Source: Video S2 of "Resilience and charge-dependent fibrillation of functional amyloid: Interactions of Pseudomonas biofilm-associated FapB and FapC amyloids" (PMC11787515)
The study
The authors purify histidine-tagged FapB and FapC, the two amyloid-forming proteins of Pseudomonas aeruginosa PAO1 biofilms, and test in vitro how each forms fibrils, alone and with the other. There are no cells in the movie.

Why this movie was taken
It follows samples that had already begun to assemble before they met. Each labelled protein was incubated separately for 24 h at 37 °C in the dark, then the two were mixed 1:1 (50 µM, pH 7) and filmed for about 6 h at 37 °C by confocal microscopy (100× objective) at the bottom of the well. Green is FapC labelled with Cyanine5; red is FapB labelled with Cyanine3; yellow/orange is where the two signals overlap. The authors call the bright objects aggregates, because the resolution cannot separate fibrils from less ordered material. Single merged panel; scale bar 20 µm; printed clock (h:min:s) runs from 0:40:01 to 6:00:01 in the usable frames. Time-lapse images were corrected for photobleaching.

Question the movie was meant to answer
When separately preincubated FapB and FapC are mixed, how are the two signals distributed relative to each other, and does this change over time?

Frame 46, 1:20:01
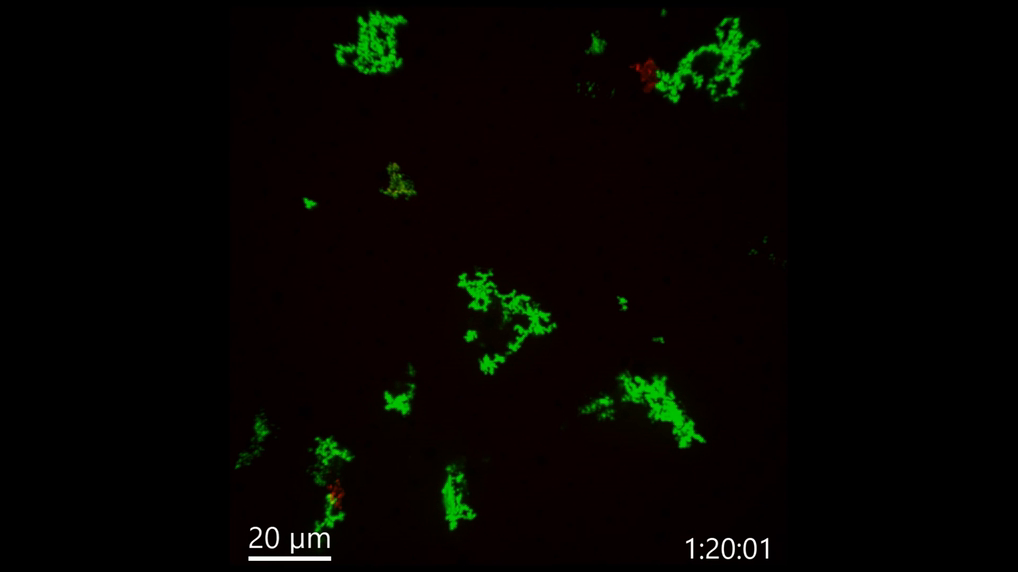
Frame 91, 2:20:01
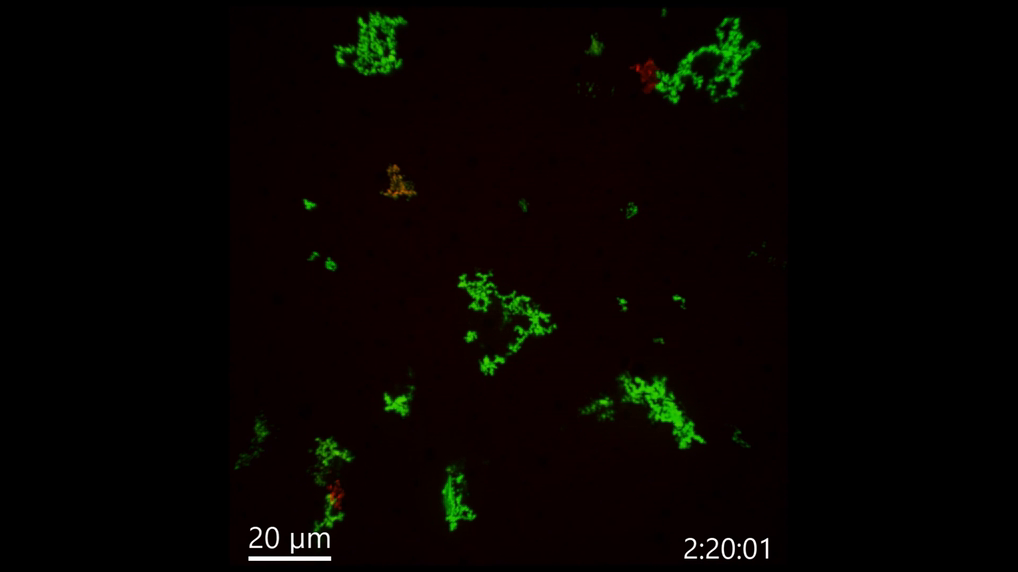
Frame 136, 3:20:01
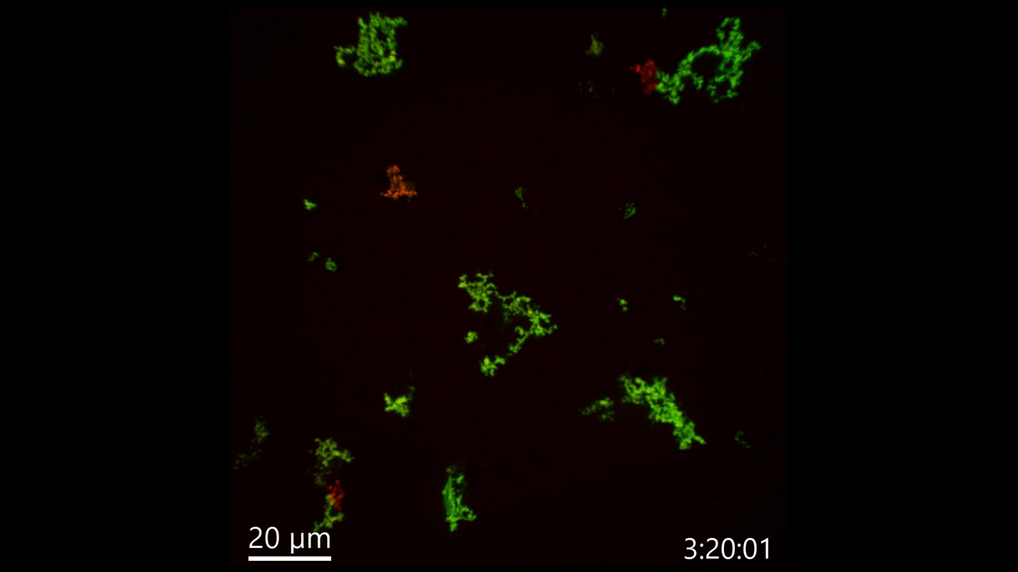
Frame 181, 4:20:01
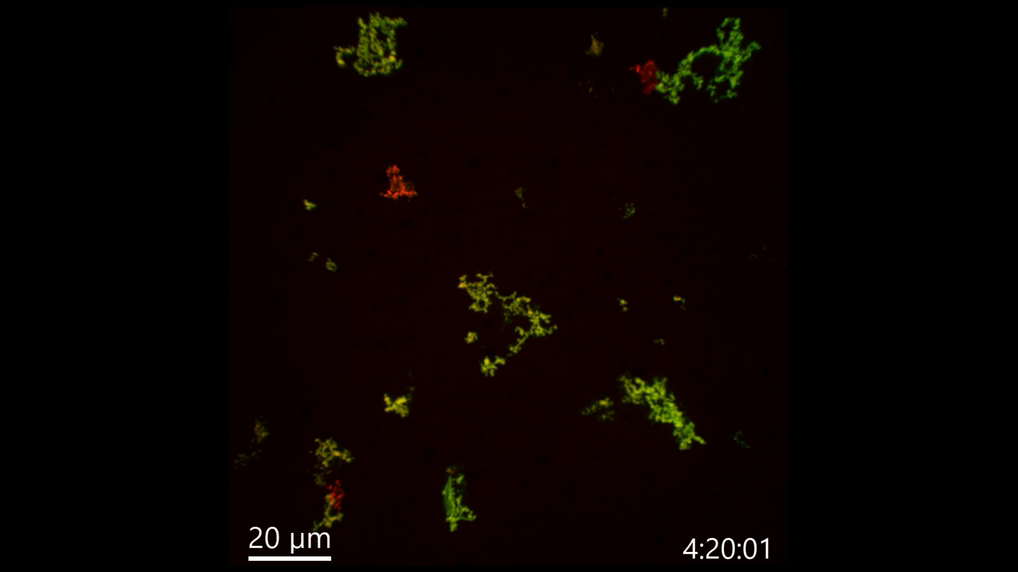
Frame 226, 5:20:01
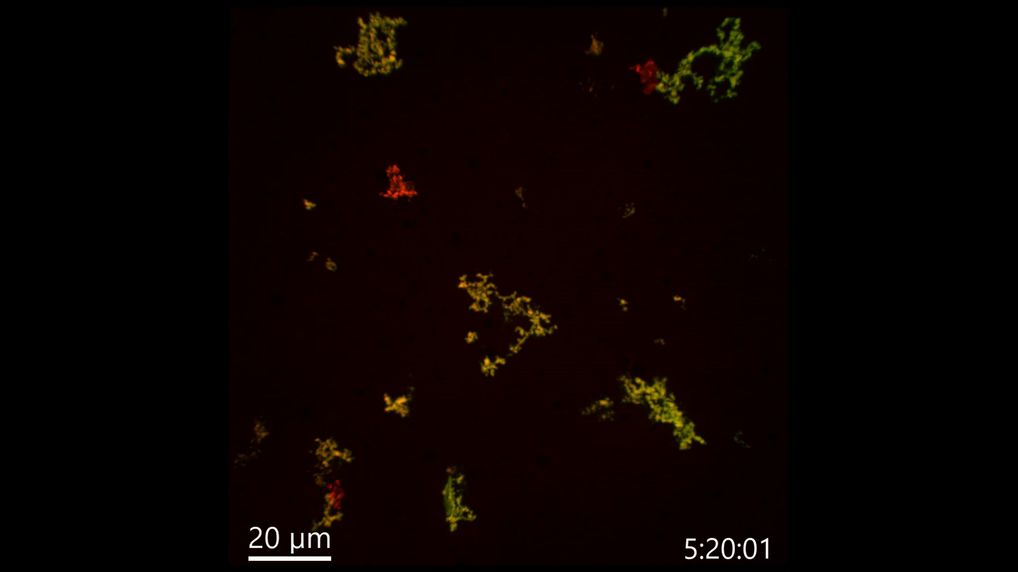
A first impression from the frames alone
FapC that spent hours in the mixture lands without FapB signal and mixes only after arriving. Seen: clusters that appear by 1:00 to 2:00 carry little or no FapB signal on arrival and are mostly clearly mixed by about 4:00 to 5:00. The tiny 5:40 arrival still has almost none at 6:00 while equally dim older clusters show it. If dispersed FapB coated FapC in solution, late arrivals should land already mixed. Inference: the clock starts at the imaged surface, which points to light (dye loss, conversion or unmasking) or to FapB binding that is efficient only at the well bottom.

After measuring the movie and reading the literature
Late protein clusters redden only after landing
FapC clusters that come into view hours after the two proteins were mixed mostly arrive without FapB-coloured signal and gain it afterwards, which a dye effect of repeated laser scanning explains best, although FapB binding that starts late and needs time after landing fits the timing equally well.

The decisive controls are absent: there is no FapC-Cyanine5-alone time lapse, no unscanned neighbouring field and no varied scan interval. What follows identifies the clock only partly and does not show the cause.

The question is whether FapB gradually joins FapC aggregates or whether the colour change follows another clock. Late-landing clusters help, because they share the mixture's age but not its imaging history.

In Video S2 the observation holds. Seven of eight clusters landing from 1:00 to 2:00 arrive with little or no red, and all eight redden. The one 5:40 arrival is barely above background (1.5 to 1.8 units, null -1.6 to 1.2), while similarly dim pixels of most older clusters read 13 to 29. Yet three of the eight track their neighbours, so S2 alone is weak evidence for a landing clock.

Video S1 repeats it. Of 28 clusters landing at 5:40 to 14:40, 27 arrive near their pre-landing red level and 27 redden, a median 200 min after landing whatever the hour (rho -0.03). Age of the mixture alone therefore does not set their colour.

Scans or minutes? S1 is displayed hourly at first and every 20 min later. Clusters present at 1:00 take 380 min and those landing at 5:20 take 200 min, but both take 10 to 11 displayed scans. Among 84 clusters that landed in view, scan counting predicts reddening with an error of 61 min, against 89 for minutes since landing and 133 for time since mixing. However, a model of true binding with a late global onset plus a lag after landing does as well (62 min), and in S2 the lag shortens from 5 to 6 scans to 3 to 4 as landing gets later (n=8). Green and red timing are also uncorrelated across S1 arrivals.

I infer that light dose is the main cause, at about 60%. Laser blue-conversion of Cy5, and false colocalization by far-red dyes, are documented (PMC8246296); unmasking of bound FapB-Cyanine3 as Cyanine5 bleaches is the alternative light route. Endpoint-only Fig S7A looks mostly green at 20 h where the movie is orange, but Fig S7B and Fig 7A show overlap without a time lapse, so some real binding is likely. Figs S6 and S9 show each protein only in its own channel.

The authors discuss neither arrivals nor dye conversion. What is new is the within-movie clock test; the candidate artefact is known.

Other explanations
1. True FapB binding with a global onset (S1, roughly 7 h after mixing) plus a lag after landing: about 25%. For: predicts S1 as well as scan counting (RMSE 62 v 61 min, n=84), fits the intermediate S2 slope (0.40, n=8), and Figs 7A and S7B show overlap without a time lapse. Against: it needs two clocks, and Fig S7A at 20 h looks mostly green (display scale unknown).
2. Surface-only binding clocked in minutes since landing: about 5%. Against: RMSE 89 min.
3. Time-since-mixing coating alone: about 5%. Against: RMSE 133 min; the S1 cluster landing at 14:40 is at baseline beside residents averaging R 84. For: 3 of 8 S2 arrivals track residents.
4. Display, compression, bleach correction: about 5%. A global factor cannot make neighbours differ by landing time; saturation may hide early green loss.
Assembly from soluble FapC at the surface is possible in S1, could explain red-free arrival and is not excluded; less likely in S2 (24 h preincubated).

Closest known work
PMC8246296 (passages opened) is nearest: laser blue-conversion of far-red dyes including Cy5, with false-positive colocalization; red rises only where A647 label lies. It used TIRF of cells over seconds. PMC11543600 (passages opened): 640 nm confocal scanning causes photoblueing read with 561 nm excitation within ten frames, for other dyes (STAR RED, ATTO 647N). PMC4814926 (not opened, a check abstract): two-photon conversion of cyanine-based dyes. PMC8993219 (not opened, a check abstract): unidirectional amyloid cross-seeding. PMC11787515: source, opened. What is left as new: late arrivals and a change of displayed interval used as a within-movie test of which clock sets apparent Fap colocalization; the mechanism is not new.

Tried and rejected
Results against or not for the reading: S2 scan lag shortens with later landing; the two-clock binding model ties with scan counting; S1 green and red timing uncorrelated across arrivals; S2 tile green loss v red null (rho 0.11, p 0.45); some dim clusters lose green with little red (S1 7:20 landing, G 99 to 13, R 6 or less; S2 objects 17 and 25), though detachment or defocus is possible; one S1 arrival (9:40) lands partly red, R 17. The all-cluster slope (0.99 scans, n=252) includes 168 clusters already present at 1:00, whose landing time is unknown, so I now rest on the 84. 11 of 263 detected clusters never reached threshold and were left out. Neighbouring clusters may be fragments of one landing. For: S1 tile timings of green loss and red correlate (rho 0.50), and S2 red per initial green falls towards the field edge (rho -0.50). Fig S7 was judged by eye. A check gave no output.

